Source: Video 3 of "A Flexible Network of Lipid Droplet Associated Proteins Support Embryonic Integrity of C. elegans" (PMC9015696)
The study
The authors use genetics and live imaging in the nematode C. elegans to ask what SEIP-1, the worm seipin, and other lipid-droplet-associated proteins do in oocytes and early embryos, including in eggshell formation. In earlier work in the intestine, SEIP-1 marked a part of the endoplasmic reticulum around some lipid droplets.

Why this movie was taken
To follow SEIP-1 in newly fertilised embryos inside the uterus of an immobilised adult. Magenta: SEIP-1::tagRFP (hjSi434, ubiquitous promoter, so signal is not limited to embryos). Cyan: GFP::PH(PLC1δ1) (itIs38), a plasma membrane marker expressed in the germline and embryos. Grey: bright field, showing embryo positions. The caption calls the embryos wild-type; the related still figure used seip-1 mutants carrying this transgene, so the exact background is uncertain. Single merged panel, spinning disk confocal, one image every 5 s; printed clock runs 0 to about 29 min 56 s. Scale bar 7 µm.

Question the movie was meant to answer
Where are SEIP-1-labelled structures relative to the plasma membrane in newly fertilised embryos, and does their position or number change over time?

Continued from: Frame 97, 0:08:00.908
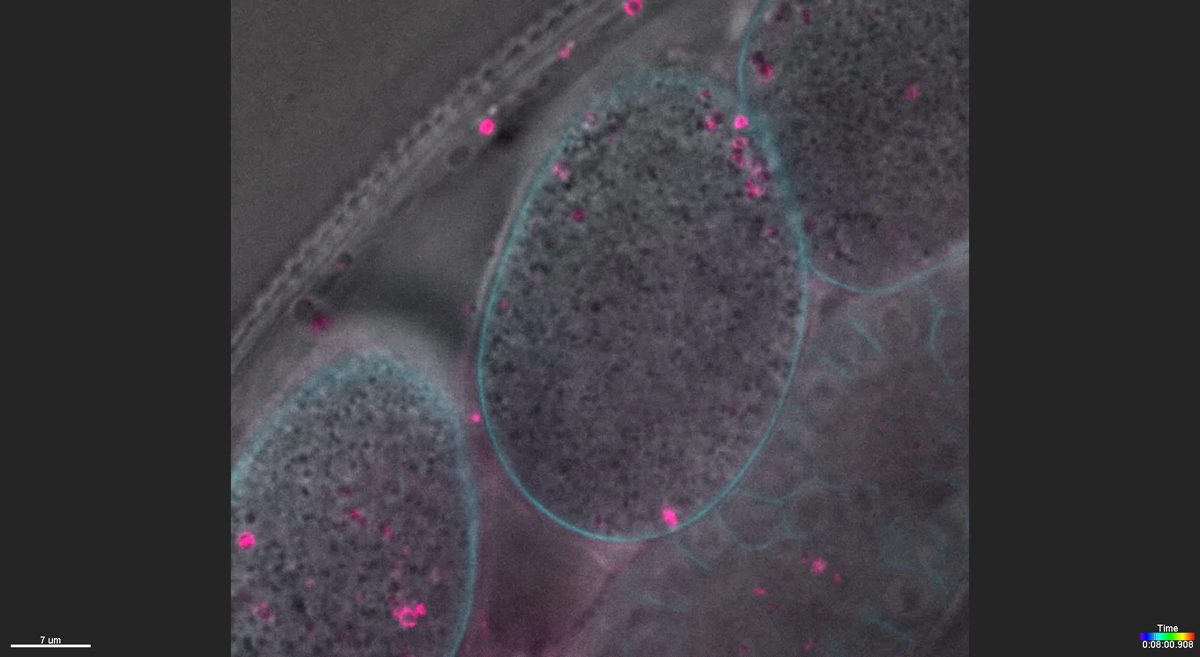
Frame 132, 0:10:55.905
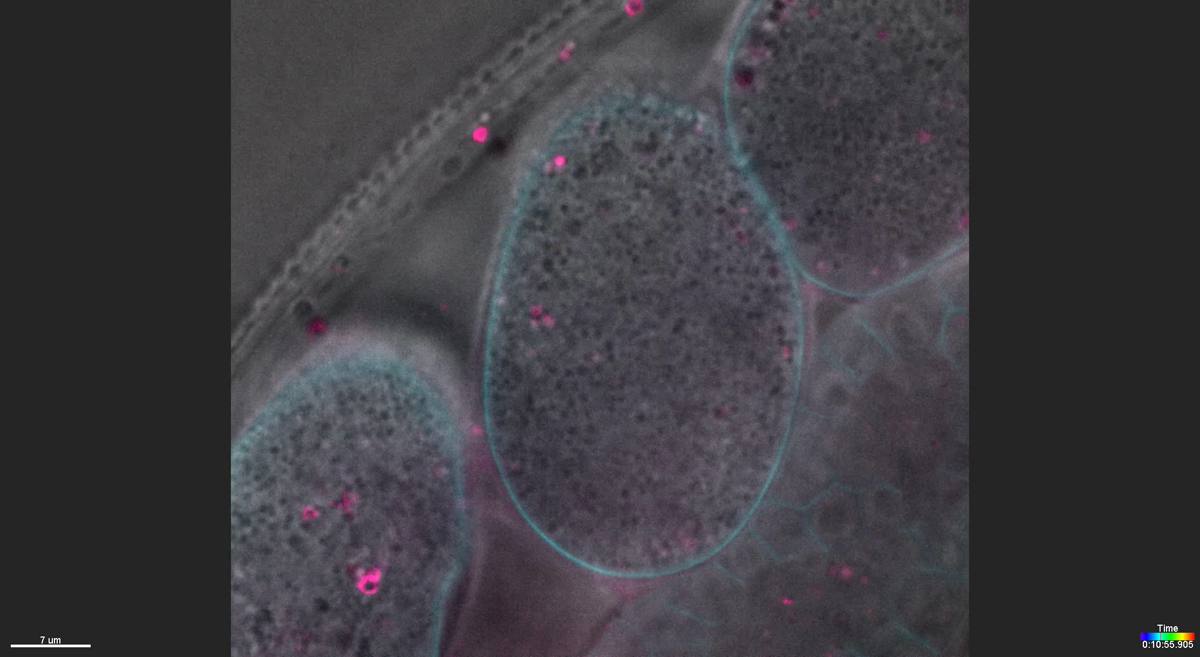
The pressing neighbour is reshaping the uppermost embryo into a pear. Its tip pushes about 1 µm further in, flattening the flank it touches, while the embryo's leading end creeps about 3 µm onward in nearly 3 min. This is slower than the earlier slide and suggests passive squeezing of an egg still soft enough to yield. The lower egg's flank begins to indent again by 10:55.

One SEIP-1 compartment offers the clearest approach to the surface so far. On the body-wall-side leading flank it appears about 3 µm inside the membrane near 9:00, lies within 2 µm by 9:30 and within 1 µm by 9:55, then dims and is gone by 10:55. It could be docking and losing its coat, but a tilting path out of focus is equally possible, and no fusion is visible.

The row facing the neighbour fades by about 9:00 and the bright leading body dims early, so the cortical population in view shrinks. Deeper rings persist, including a large sharp cluster in the lower egg, arguing against general bleaching.

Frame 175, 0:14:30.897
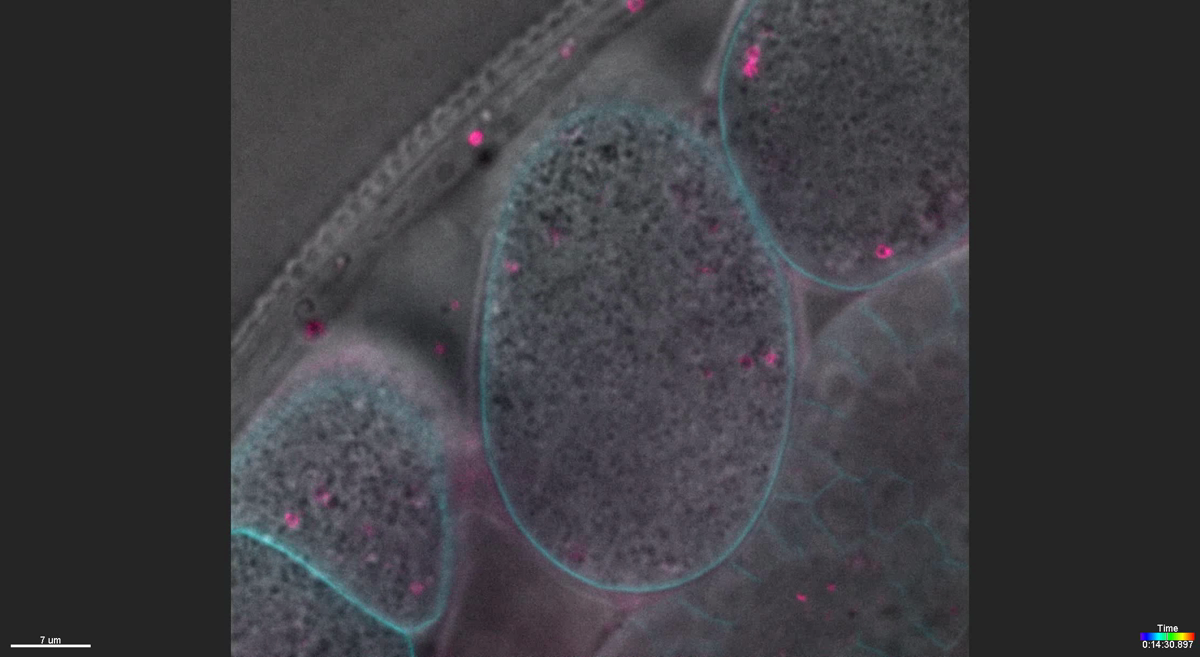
The lower egg completes its cleavage in this optical section, most likely the first mitotic division. A GFP::PH-lined furrow indents the gonad-facing flank by about 11:05 and cuts in from that side; by 12:05 a bright membrane spans the visible cytoplasm, then persists and bows by 14:30. Its brightness fits two apposed daughter membranes. Unlike the earlier furrow, this one does not reopen.

The division comes about 7 min after the first furrow relaxed. In the companion wild-type movie another egg in the uterus also retracts a complete pinch and cleaves roughly 7 min later, so pseudocleavage followed by cytokinesis is the best reading.

Both daughters receive SEIP-1 compartments. The large cluster sits beside the advancing furrow tip at 11:25–11:45, lies just across the new membrane at 12:05, then leaves view; smaller rings remain in the other daughter, several near the flank and furrow, without visible fusion.

The uppermost egg, creeping only about 1 µm, shows no furrow and is probably younger. SEIP-1 compartments reappear within about 2 µm of its gonad-side membrane, so a cortical population persists, though only about half of those now visible are that shallow.

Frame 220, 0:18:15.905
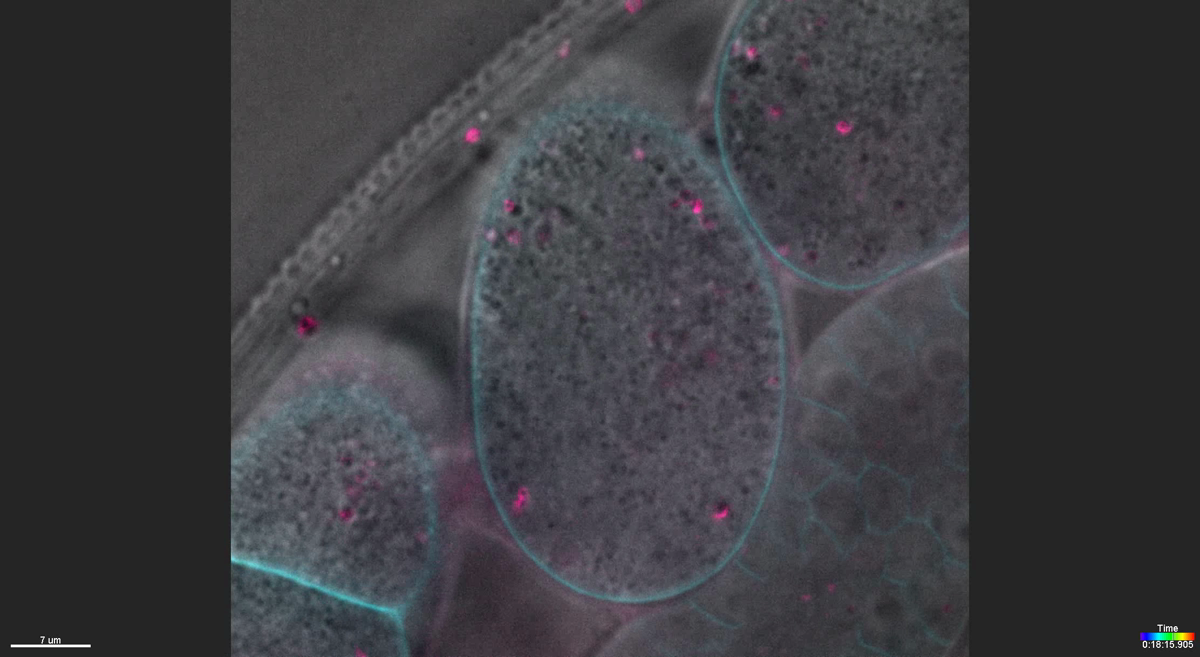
SEIP-1 compartments in the undivided uppermost embryo can move close to the plasma membrane and back again. On the leading flank facing the lower egg, one appears about 1.5 µm inside by 16:20, lies within about 1 µm and dims near 17:45, then is brighter about 2.5 µm inside at 18:15. If it is the same compartment, the dimming was not loss, weakening the coat-loss reading I offered for the 9:00-10:55 approach. More compartments sharpen along both rear flanks, but these could be changes of focus. The egg shifts only about 1 µm and shows no furrow.

In the divided lower egg, the boundary between daughters straightens, so forces on its two sides may be evening out, or the cells are tilting. A crisp SEIP-1 ring persists for over 2 min in the visible daughter, ending in a loose central group while a flank ring fades; streaming or refocusing could explain this.

The granular neighbour's compartments change fastest, but none visibly fuses.

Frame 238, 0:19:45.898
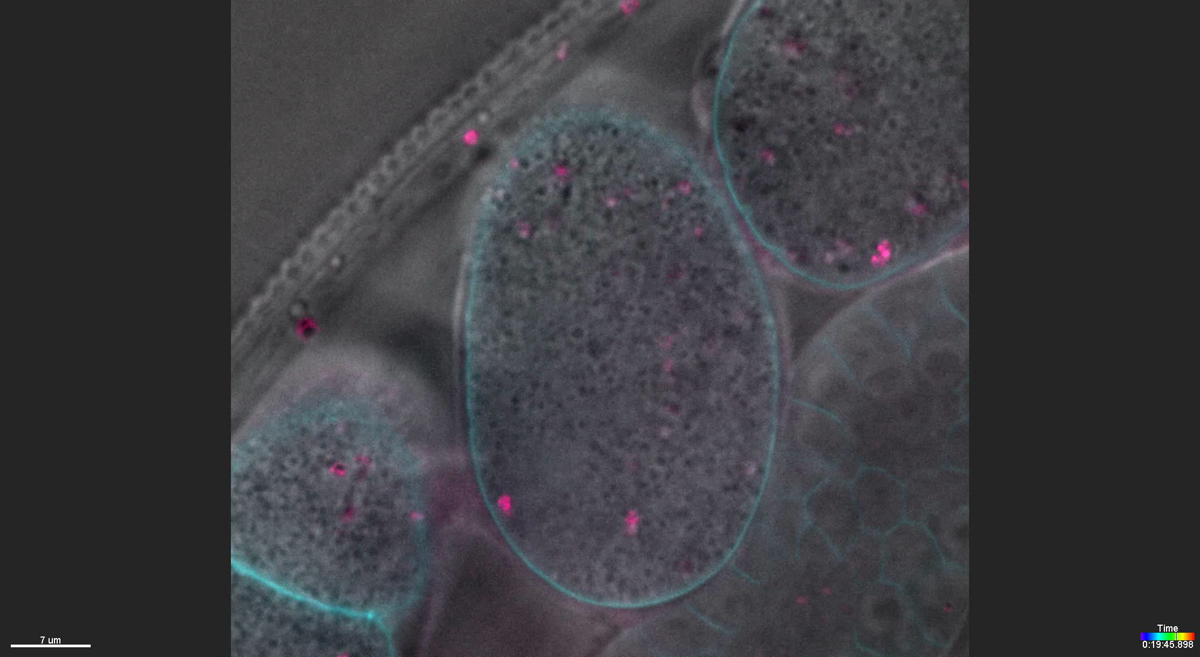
The uppermost embryo's cytoplasm is circulating. A gonad-side SEIP-1 ring slides about 4 µm rearward along the flank between 18:25 and 19:45, rising from about 2.4 to 1.4 µm beneath the membrane as it pales. Over the same period a central compartment moves about 4 µm the opposite way, toward the leading end. The egg itself advances only about 0.5 µm, so this is movement inside the cell. Cortex flowing one way with deeper cytoplasm returning is what polarising flow does in other one-cell embryos, away from the sperm centrosome. A granule-poor zone standing out by about 19:00, some 6 µm inside the body-wall side near the leading end, could hold that centrosome and its pronucleus, but neither is labelled and meiotic streaming remains possible.

The best-tracked cortical cluster does not follow. On the leading flank facing the lower egg it moves from about 2.3 µm inside the membrane to about 0.8 µm by 19:30, becoming more compact, then sits bright at about 1.4 µm by 19:45. Close approach need not lead to coat loss or fusion.

The granular neighbour ends with a bright group near its gonad-side membrane. In the divided egg, central rings persist.

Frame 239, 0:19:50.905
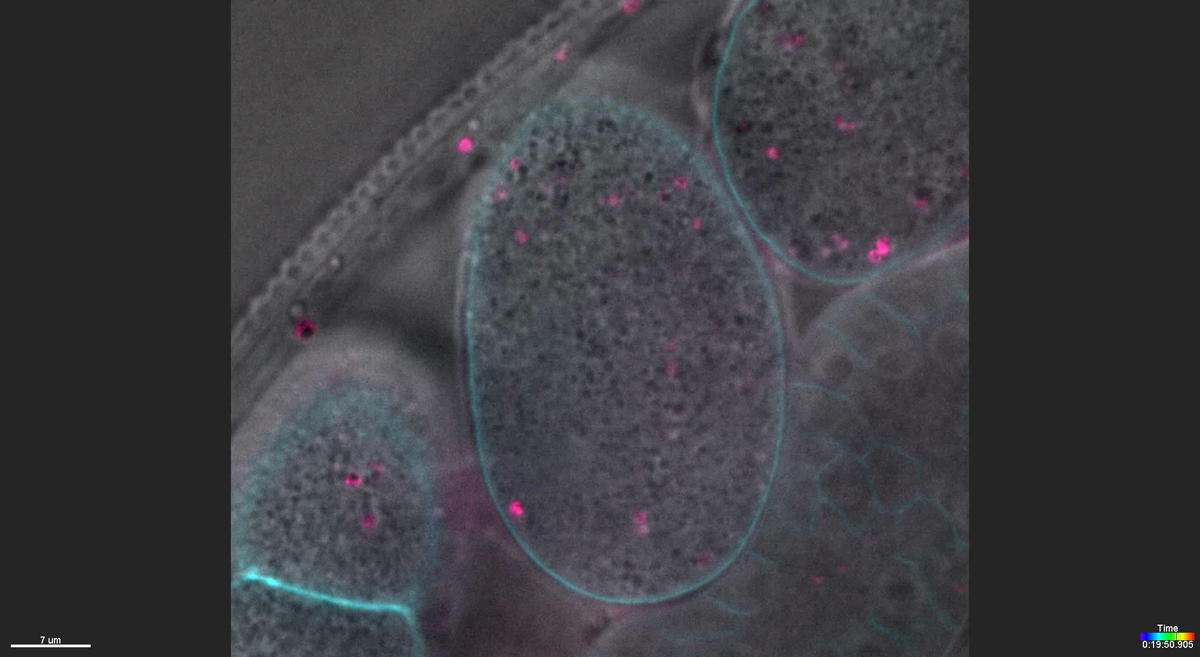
The mother probably twitched or her uterus contracted, jolting the eggs within a single 5 s step. The divided lower egg moves most: its visible daughter comes more fully into view, and the GFP::PH-lined boundary shifts toward the uppermost embryo, tilting by roughly 10°. The uppermost embryo's leading flank moves about 1 µm the same way, while the gonad germ cells shift and the body wall barely moves. This is faster than the recent creep, but the muscle responsible is not resolved.

SEIP-1 compartments are mostly carried along. The uppermost embryo's leading-flank cluster stays bright about 1.5 µm inside the membrane as both shift, so the displacement is not transport within the cytoplasm. The lower daughter's central rings move 1-2 µm, nearly keeping their arrangement, and one shows a clearer unlabelled core. Its ambiguous flank spot nearly disappears, but the daughter's outline remains hazy and the egg has turned, so leaving focus is likelier than release. No fusion is visible.

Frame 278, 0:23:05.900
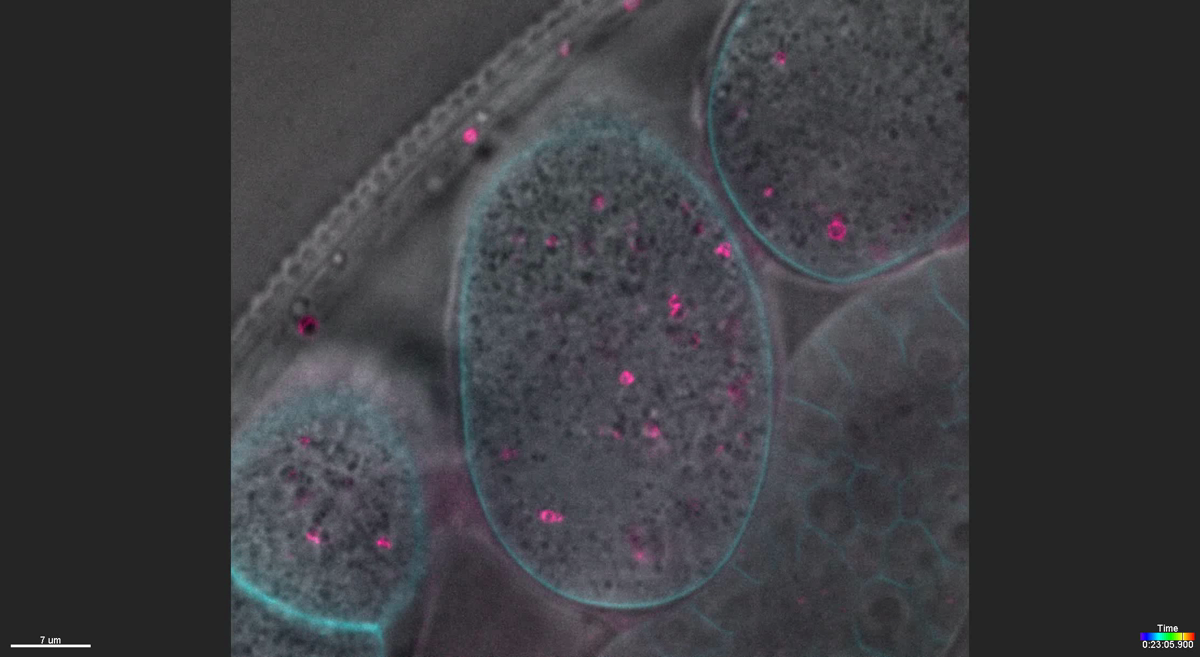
The uppermost embryo's SEIP-1 population moves from its rim to its interior. The share of visible compartments lying within 3 µm of the membrane falls from about 60% to about 20% after 19:50, while the number in the section roughly doubles. The section keeps nearly the same width, about 27–28 µm, so a grazing cut does not readily explain it, although tilt may bring some rings in; formation of new ones is not shown. Flow is a likely carrier. A gonad-side ring just under the membrane slides about 4 µm rearward between 20:10 and 21:10, reaching within 1 µm before paling and leaving view, with no visible fusion.

The granule-poor zone near the leading end enlarges and moves from about 5–6 µm to about 9–10 µm inside the body-wall flank by 22:30, as a sperm pronucleus with its aster would when leaving the cortex.

The best-tracked cortical cluster leaves the surface intact: it opens into touching rings by about 20:20, stays about 1.5–2 µm deep until 21:10, then moves inward to lie about 4 µm deep by 23:05, still a coated pair. Cortical residence is reversible here. No furrow forms.

The divided egg rocks, and the granular neighbour shows a large, crisp ring about 4 µm inside.

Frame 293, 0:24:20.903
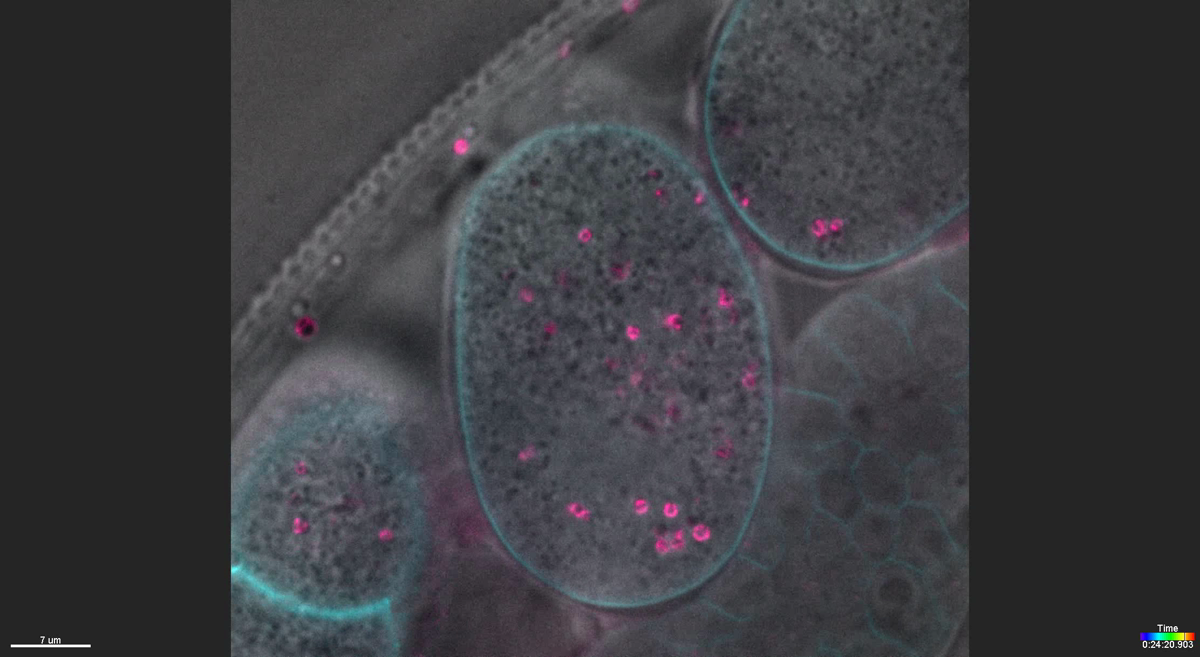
The uppermost embryo probably rocks back toward level, bringing more existing SEIP-1 compartments into view. Diffuse patches near its leading end sharpen into about five rings by 24:05, as the GFP::PH haze at its rear resolves into a clean edge. The visible count therefore rises without evidence of new formation. These rings lie about 3 µm or more inside the membrane and keep unlabelled cores.

Real movement is superimposed. The coated pair near the leading end travels about 2.5 µm inward, away from the body-wall flank. Meanwhile a cluster near the rear, on the side facing the granular neighbour, appears to slide 4-5 µm rearward, staying within 1-2 µm of the membrane but shrinking and dimming. Cortical or cytoplasmic flow could carry it, although rocking contributes and its dimming does not show coat loss.

The neighbour's large ring fades, then a touching group appears nearby, so focus loss again mimics disappearance. The divided egg's daughter retains three compartments. No fusion is visible.

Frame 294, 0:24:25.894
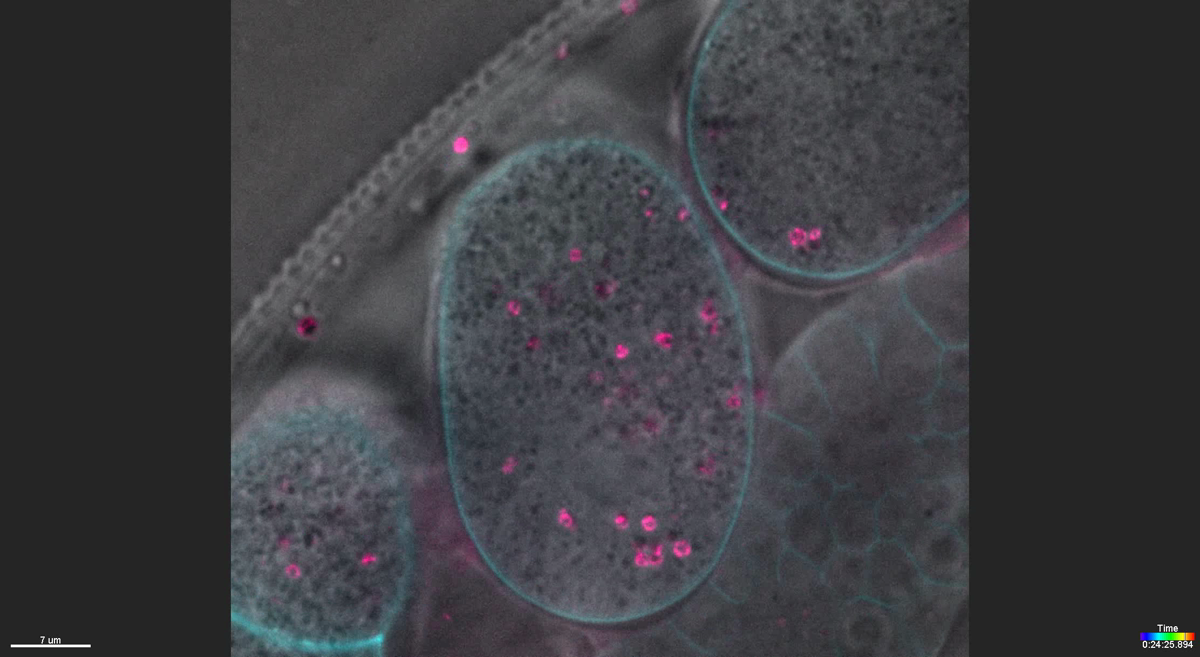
The mother probably twitches or contracts her uterus, jolting all three eggs along it within one 5 s step. The uppermost embryo and its granular neighbour move about 2 µm, and the divided egg about 2-4 µm ahead of them. Unlike in the early slides, the gonad's germ cells shift the same way, by about 3-4 µm, while the body wall stays put, so this looks like a pull on the mother's internal tissues rather than pressure from one incoming egg. The muscle responsible is not resolved.

The uppermost embryo carries its SEIP-1 compartments with it. The leading-end rings and flank compartments nearly keep their spacing and depth beneath the GFP::PH-labelled membrane; small differences in displacement fit a turn of a few degrees. This is therefore not transport within the cytoplasm.

In the divided egg's visible daughter, the paired cluster dims as a crisp ring appears nearby. Tilt or refocusing could explain both, so the count is not informative. No fusion is visible.

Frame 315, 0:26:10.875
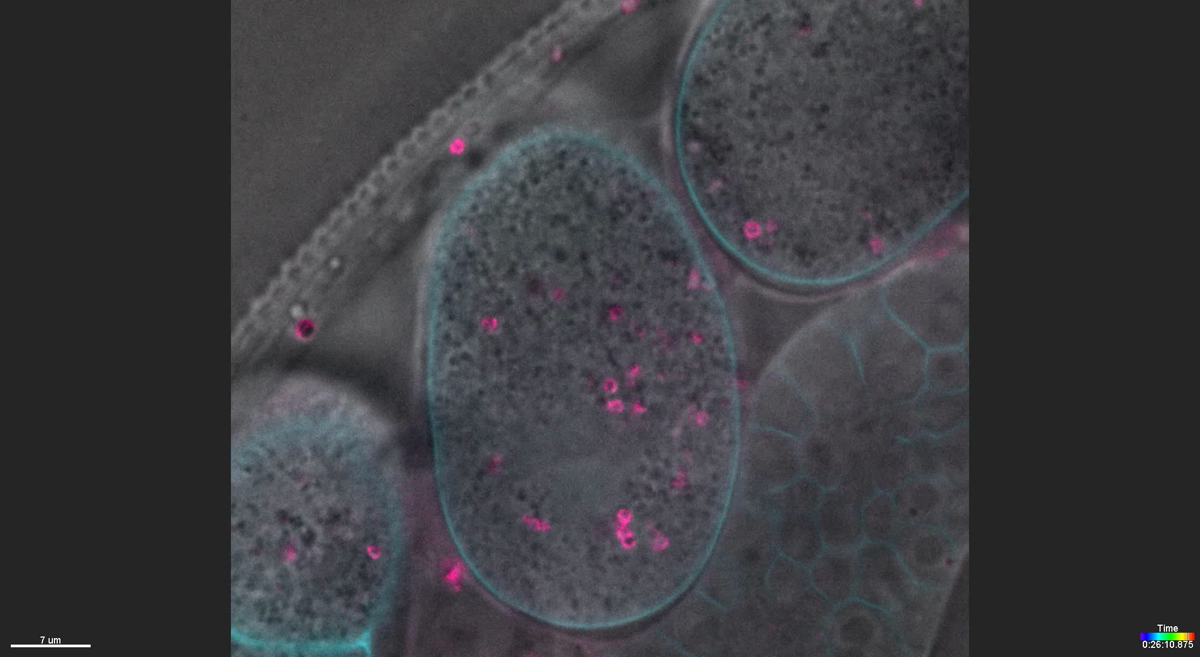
The uppermost embryo's cytoplasm keeps circulating. Until about 25:20, compartments 6 µm or more deep drift 2-3.5 µm toward the leading end, then nearly stop. A gonad-side cluster just beneath the membrane moves about 3 µm rearward over the same period, while the egg shifts only about 1 µm sideways. Whole-egg movement cannot easily produce these opposite directions, though tilt may contribute. In one-cell embryos, polarising cortical flow runs anteriorly and deeper cytoplasm returns posteriorly, so the leading end may be posterior.

Near that end, SEIP-1 rings surround a zone poor in granules and free of coated compartments. From about 25:40 a pale, round body about 5 µm across stands out inside it, probably a pronucleus; nothing labels its envelope or chromatin, but it makes meiotic streaming a weaker explanation. A trio sharpens behind this zone, probably by refocusing, and the leading rings crowd into a touching stack without clear merging.

A SEIP-1 patch outside the leading flank sharpens within an already diffuse extraembryonic signal, so it is probably maternal rather than released. No fusion is visible.

